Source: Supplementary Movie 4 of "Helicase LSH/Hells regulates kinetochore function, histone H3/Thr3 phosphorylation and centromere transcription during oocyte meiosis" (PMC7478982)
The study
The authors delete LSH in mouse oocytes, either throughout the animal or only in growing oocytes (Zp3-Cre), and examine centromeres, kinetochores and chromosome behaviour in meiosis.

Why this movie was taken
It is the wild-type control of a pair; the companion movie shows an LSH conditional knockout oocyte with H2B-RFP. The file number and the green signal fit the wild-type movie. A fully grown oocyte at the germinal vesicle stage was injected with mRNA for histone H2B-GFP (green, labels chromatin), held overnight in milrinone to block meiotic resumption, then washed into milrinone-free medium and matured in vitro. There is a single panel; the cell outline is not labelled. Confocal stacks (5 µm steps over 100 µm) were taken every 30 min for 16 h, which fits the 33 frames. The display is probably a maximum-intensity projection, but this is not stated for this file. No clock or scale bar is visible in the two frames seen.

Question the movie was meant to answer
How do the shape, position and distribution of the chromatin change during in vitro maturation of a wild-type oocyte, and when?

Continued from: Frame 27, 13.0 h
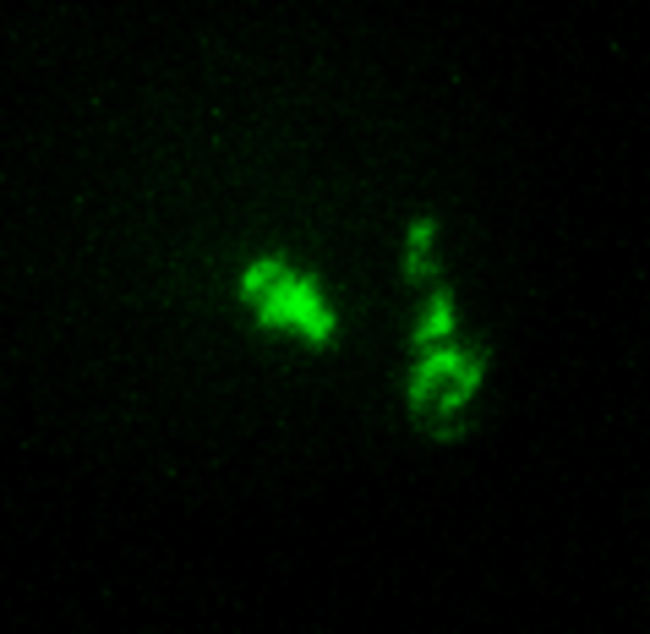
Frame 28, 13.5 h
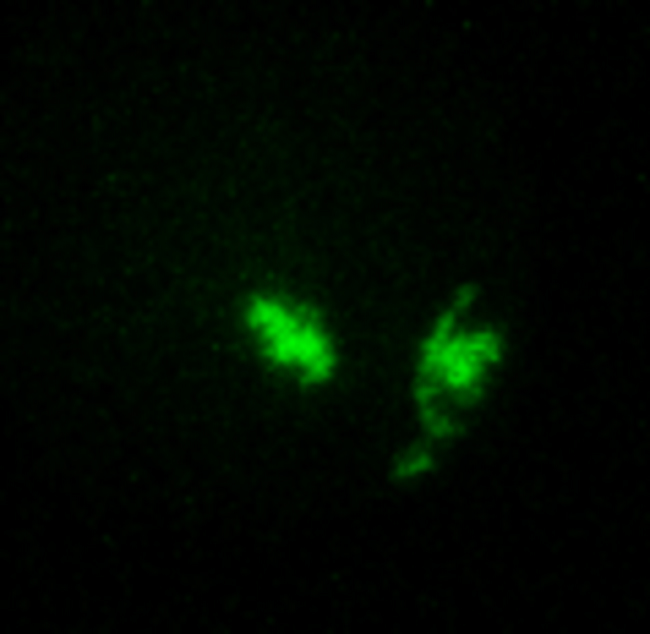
The egg is probably holding its chromosomes on a metaphase II plate while the polar body set continues to rearrange without order. The H2B-GFP bar kept its length and thickness, turned by less than 10° and remained undivided. In other mouse eggs, Emi2 restrains the APC/C at this stage, so cyclin B1 and centromeric cohesin persist and sisters stay together. A second similar frame strengthens the plate reading, but does not yet show a lasting arrest.

The polar body set's ring is gone. Its dyads now form an irregular core with a protruding strand and a faint chain ending in a clump at the end opposite the earlier detached one. Because the bar and the pair's axis barely turned, whole-oocyte rotation cannot easily explain this. Loose dyads in a polar body lacking a stable spindle, or the polar body itself rolling, could.

The bar shifted by about a third of its length and its partner moved broadly the same way, with similar spacing. The oocyte's faint outline moved with them by a similar amount, so this is mostly drift of the whole cell rather than spindle movement.

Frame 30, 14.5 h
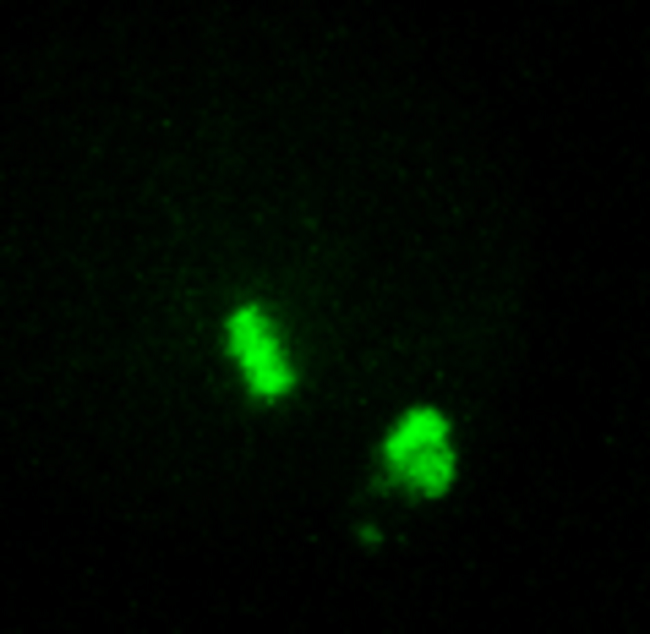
The egg is probably now holding a metaphase II arrest, with its chromosomes kept as a plate while the polar body set collects into a compact clump. The H2B-GFP bar has stayed undivided and of similar size since 13.0 h, as expected if centromeric cohesin is intact and the APC/C restrained.

The polar body set drew in its strands. It became an oval core with a curved tail by 14.0 h, then a bright, two-lobed mass with one small clump still apart. That clump lies outside the egg's faint outline, so it belongs with the polar body. Its dyads may be collapsing together as polar body microtubules fail, or gathering on a residual spindle; a changed view could hide some spread. This compaction tempers my emphasis on continuing disorder, but the mass is still no plate.

The bar and the pair's axis both turned about 20° in the same sense, with spacing wider by about a seventh, so whole-oocyte rotation explains most of that turn, but not the polar body set's change of form.

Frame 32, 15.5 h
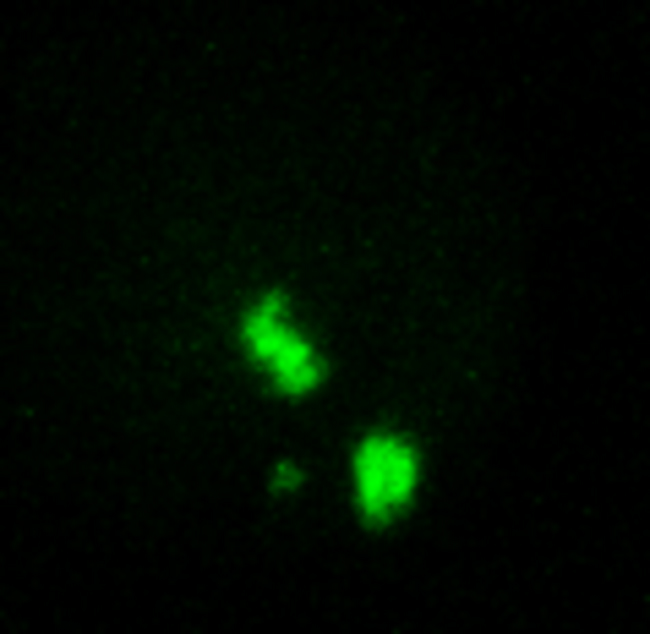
The egg is probably still arrested at metaphase II, with no sign that sister chromatids have parted. At 15.0 h the H2B-GFP plate was broader and dimmer at the end away from its partner. By 15.5 h it was a narrower bar again, with that end curving into a hook. A few dyads may be shifting on the spindle, or a tilted plate may be exposing its rim, but no gap splits it lengthwise.

The polar body set drew into a dense oval, still not a plate. Its outlying clump appeared as two bodies at 15.0 h and as one patch now, with no loss of total signal; it holds about a twentieth of the polar body set's signal, roughly one dyad's worth. It swung roughly 60° around the oval at similar distance, as expected if the polar body rolled with its contents. It now lies nearer the plate and inside the egg's projected rim. The clump at 14.5 h lay outside that rim, so if this is the same body, the polar body has probably tipped over the egg's surface; a chromosome left in the egg is less likely but not excluded.

The pair's axis turned about 20° while the bar turned slightly the opposite way, and their spacing shortened by about a seventh, so simple in-plane rotation of the whole oocyte no longer suffices. Polar body movement, spindle rotation or tilt must contribute.

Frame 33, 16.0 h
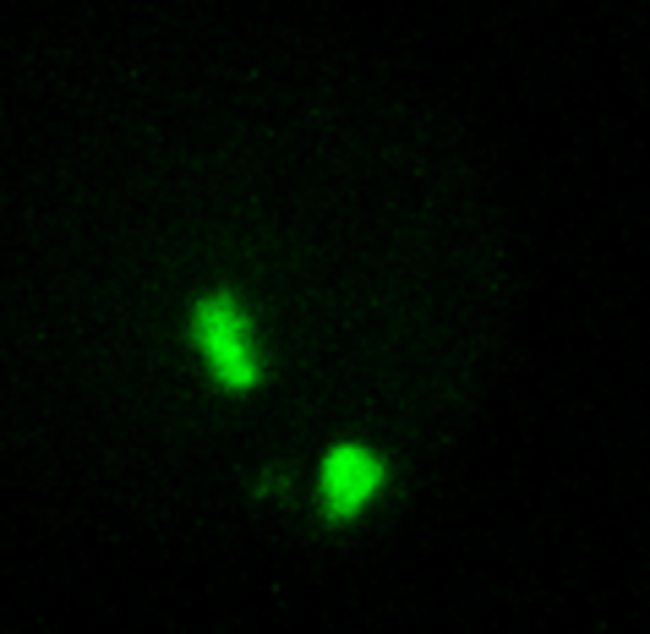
The egg ends the recording probably arrested at metaphase II, with sister chromatids still together. The H2B-GFP plate has kept one undivided bar for three hours, since 13.0 h, as expected if Emi2 restrains the APC/C. The hook seen at 15.5 h is gone, so it was a brief dyad shift or a tilt. The plate still lies well inside the cell's faint outline in projection, so this view cannot show how close it is to the cortex above or below it.

The plate turned by about 12° while the pair's axis barely turned, the opposite way. Spindle rotation, tilt or movement of the polar body could explain this; both sets also shifted the same way, farther than the cell outline did.

The polar body set is now a shorter, dense wedge, probably dyads collapsing without a working spindle. Its outlying patch lost roughly 40% of its signal within this half hour and looks more diffuse, perhaps decondensing, degrading or lying between 5 µm steps. It is now closer to the wedge and farther from the plate, which weakens my concern about a chromosome left in the egg, without excluding it.

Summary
A mouse oocyte resumes meiosis when falling cAMP releases CDK1; it then condenses its bivalents, builds a spindle without centrosomes, separates homologues and stops at metaphase II. In this wild-type oocyte, H2B-GFP chromatin began as an irregular prophase-like mass near the cell's middle, compacted by 1.0–1.5 h and opened into separate clumps by 2.5 h, so the nuclear envelope had probably broken down by then. Bivalents rearranged until about 7.0 h, probably while making and correcting kinetochore attachments, then formed a likely metaphase I plate at 7.5–8.0 h as the chromatin moved toward the cortex. The plate loosened and became wedge-shaped by 9.0 h, and at 9.5 h homologues lay in two separate sets. By 10.0 h the outer set was leaving in the first polar body. The egg's set stayed condensed, was most tightly gathered at 10.0–10.5 h, loosened at 11.0–11.5 h and formed a probable metaphase II plate by 13.0 h, undivided until 16.0 h. The polar body set scattered and later collapsed into a dense mass. Envelope and spindle were unlabelled, so those stages are inferred; faint cytoplasmic H2B-GFP shows the cell outline.

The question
The movie answers most of this. Change in chromatin shape and distribution is clear: irregular mass (0.0 h), compact mass (1.5 h), dispersed clumps (2.5–7.0 h), bar (8.0 h), two sets (from 9.5 h), then a persistent bar beside a rearranging set (13.0–16.0 h). Homologue separation is timed best, to between 9.0 and 9.5 h, although it may have begun by 9.0 h. Plate timing is less certain because tilt can make an array look narrower. Position can be read against the dim outline of the oocyte: the chromatin lay about two-fifths of a radius from the centre at 5.5–7.0 h and nearly two-thirds at 9.0 h, with its leading edge about nine-tenths of the way out, while the cell itself moved little. This supports migration to the cortex, although a roll of the oocyte could change projected distances. The presumed spindle axis lay obliquely to the nearest edge, so pole-first movement is not shown. Depth is not reported, so the distance of the metaphase II plate from the cortex is unknown. One oocyte cannot show normal variation.

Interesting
First, the two sets shared a cytoplasm until division, yet by 13.0 h the egg's set was a bar and the polar body's was strung out. The polar body may fail to maintain a spindle. I am confident of the divergence and of which set is in the polar body, less of the cause. Microtubule labels would test it.

Second, a small clump trailed from the outer set at 9.5 h, with about one dyad's worth of signal, but was not separate at 10.0 h. It could be a lagging chromosome that rejoined, suggesting that wild-type anaphase I tolerates brief delays; confidence is low. Finer z-steps, imaging every few minutes and kinetochore labels would show this. I cannot link it to the later outlying patch.

Third, a patch beside the polar body set, also with about one dyad's worth of signal, kept that signal until 15.5 h and then dimmed and spread in the last frame, while the main mass stayed dense. Its chromatin may be decondensing or degrading; confidence is low, since this is one frame and focus could explain it. Longer imaging with thinner sections, then DNA and lamin staining, would help.

